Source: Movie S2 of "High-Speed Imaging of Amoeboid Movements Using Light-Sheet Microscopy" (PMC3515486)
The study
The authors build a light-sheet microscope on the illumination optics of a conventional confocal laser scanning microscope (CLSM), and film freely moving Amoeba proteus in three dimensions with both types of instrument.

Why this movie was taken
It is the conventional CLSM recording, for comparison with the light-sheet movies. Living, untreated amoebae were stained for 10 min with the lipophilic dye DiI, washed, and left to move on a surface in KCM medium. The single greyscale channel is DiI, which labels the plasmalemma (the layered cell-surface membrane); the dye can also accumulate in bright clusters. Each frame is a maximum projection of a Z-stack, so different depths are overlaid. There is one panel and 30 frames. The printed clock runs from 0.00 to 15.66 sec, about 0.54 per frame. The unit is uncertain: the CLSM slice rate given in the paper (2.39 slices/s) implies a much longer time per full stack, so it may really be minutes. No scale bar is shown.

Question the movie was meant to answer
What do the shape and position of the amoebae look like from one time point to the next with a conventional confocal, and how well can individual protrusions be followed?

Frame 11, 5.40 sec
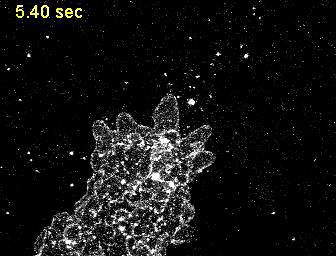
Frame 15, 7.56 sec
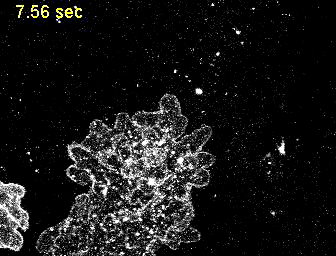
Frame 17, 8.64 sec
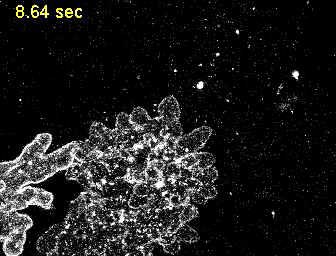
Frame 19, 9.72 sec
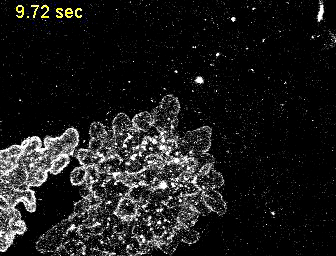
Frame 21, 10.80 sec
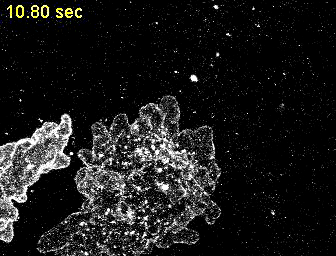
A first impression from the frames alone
Three extremities stay at fixed places while the rest of the first amoeba keeps remodelling. Seen: from about frame 10, the tips of the former-rear pseudopod and the long lower lobopodium stay almost at the same place relative to surface-fixed specks. The lowest opposite lobe seems to hold its reach from about frame 5. The former-rear tip is absorbed into a dome (frames 23-25), then a lobe stands out again at the same place without the edge having passed it. The notes treated held tips one at a time; together they form a tripod-like frame in which the other lobes come and go. Inference: a few long-lived attachments may turn directed crawling into remodelling in place, and may mark sites for repeated protrusion. Passive lag is less likely for a tip that disappears into a dome and returns to the same place. Chance, or an obstacle on the surface, remains possible.

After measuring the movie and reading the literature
Stalled amoeba keeps a few edge points fixed
In one giant amoeba that had stopped crawling, a handful of points on the outline stayed within a few micrometres of the same place while the edge between them swung by tens of micrometres, possibly because the cell remained stuck to the glass there, which was not tested.

Contact with the glass, the cause the first reader proposes, cannot be tested here: the movie is a maximum projection and nobody detached a tip. What follows is about one cell.

The amoeba first pulls in its tail spikes, then from about frame 10 stops travelling in view and remodels in place. Background specks do not drift. Against them, the former-rear tip and the long lower lobe keep their ends to about 2 pixels SD (roughly 1.5 micrometres) over frames 10-30, and the small opposite lobe stays at x=198-202 over frames 13-30. Many other edges swing by 30-50 pixels. The observation is therefore right, with about five fixed places rather than three. Scoring every lobe by one rule, 6 of 16 convex points, on four lobes, stay within 4 pixels over frames 13-30, against 1 of 36 over frames 1-10 while the cell crawls; 1 of 8 notches also stays.

Two details change. The small lobe fades and shortens at frames 9-12 before refilling to nearly its old reach. The former-rear tip never quite vanishes: neighbours bulge beside it and a faint cap remains. These two events look like thinned lobes refilling, not new protrusions finding an old site.

Several measurements limit the claim. Shuffling edge movements in short blocks rejects chance strongly, but ten-frame blocks give only p=0.03 to 0.16 depending on the centre, and single-direction walks are mostly not significant. In S5, 0 of 27 convex points hold over the movie; in S4, 5 of 34 do, but 6 of 34 notches do too. So the long hold is not shown to repeat. In S5 one held tip drifts, refills and then advances past its old limit, so holding is reversible.

Attachment to the glass remains the best explanation. Figure S2 shows that lobes of another cell can lie on the surface or stand free of it, so it cannot be assumed. Loss of polarity with idle edges is the main rival. That anchors stopped the cell is not shown, since fixed tips and stopping begin together and the lower end is out of frame.

The paper uses the movie only to show that the confocal is too slow; its figures report no held tips. Stationary lateral 'feet' are described in walking Dictyostelium. What is left as new is small: a longer hold, probably about eleven minutes, with refilling in place, in one stalled giant amoeba.

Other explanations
1. The cell lost polarity (confocal light, DiI, starvation or other stress) and some edges are merely inactive, with no special contact: 0.22. For: crawling phase keeps 1 of 36 convex points, stalled phase 6 of 16, so stalling itself may explain much; S4 fixity is shared by notches. Against: fixed places sit beside very active ones and persist across halves. Contact with the second amoeba as trigger is unlikely: it enters at frames 12-13, after the stop.
2. Chance or choosing quiet tips afterwards: 0.13. For: 10-frame-block p 0.026-0.155, sign-flip walks mostly not significant. Against: short-block nulls.
3. Surface obstacle: 0.05. The visible bright particle near T1 wanders, (101,187) at frame 10, (73,187) at 24, (100,200) at 30. Unlabelled obstacles untested.
4. Projection or segmentation artefact: 0.05. Against: lobe outlines are visible in raw crops. For: faint lobes and overlap affect T3 at 8-12, T1 at 23-25 and T2 at 16.

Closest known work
Nearest opened: PMC3212573 (passages). Walking Dictyostelium convert pseudopods to stationary side bumps, thought to be adhesion sites ('sideway stationary foots'), found after about 1 min at the rear and retracted. Same: edge convexities stationary on the substrate. Left as new: a much larger species, a stalled cell, probably about 11 min, and two instances of a thinned lobe refilling to the same reach; all in one cell.
PMC9197732 (passages): Dictyostelium attachments as discrete stationary foci, some long-lived, actin dots about 20 s. Same: discrete anchors; differs: molecular scale, other species.
PMC9986612 (passages): A. proteus membrane flow by the same group; cites older reports that markers on tail wrinkles stop where they touch the substrate. Same organism and dye; no held tips in the passages read.
PMC9614430 (keyword check): no match.
Recalled, not opened: older interference-reflection work on A. proteus contacts, which may already describe this.

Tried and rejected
- Stage drift: rejected. Repeated frames: rejected.
- Chance: rejected on short time scales, not firmly on long ones.
- Tip-specific fixity in S4 and S5: not upheld; my first outline overlay of S4 and S5 looked more supportive than the count.
- Visible debris as obstacle at T1: rejected.
- Literal disappearance and return of T1: not upheld. Unbroken hold of T3 from frame 5: not upheld.
- Automatic T2 track of a check jumped to the second amoeba; re-windowed in a check. Area and centroid of a check include the second amoeba and were not used.
- Literature searches: no paper found on held and refilled tips in A. proteus; old journals not covered.

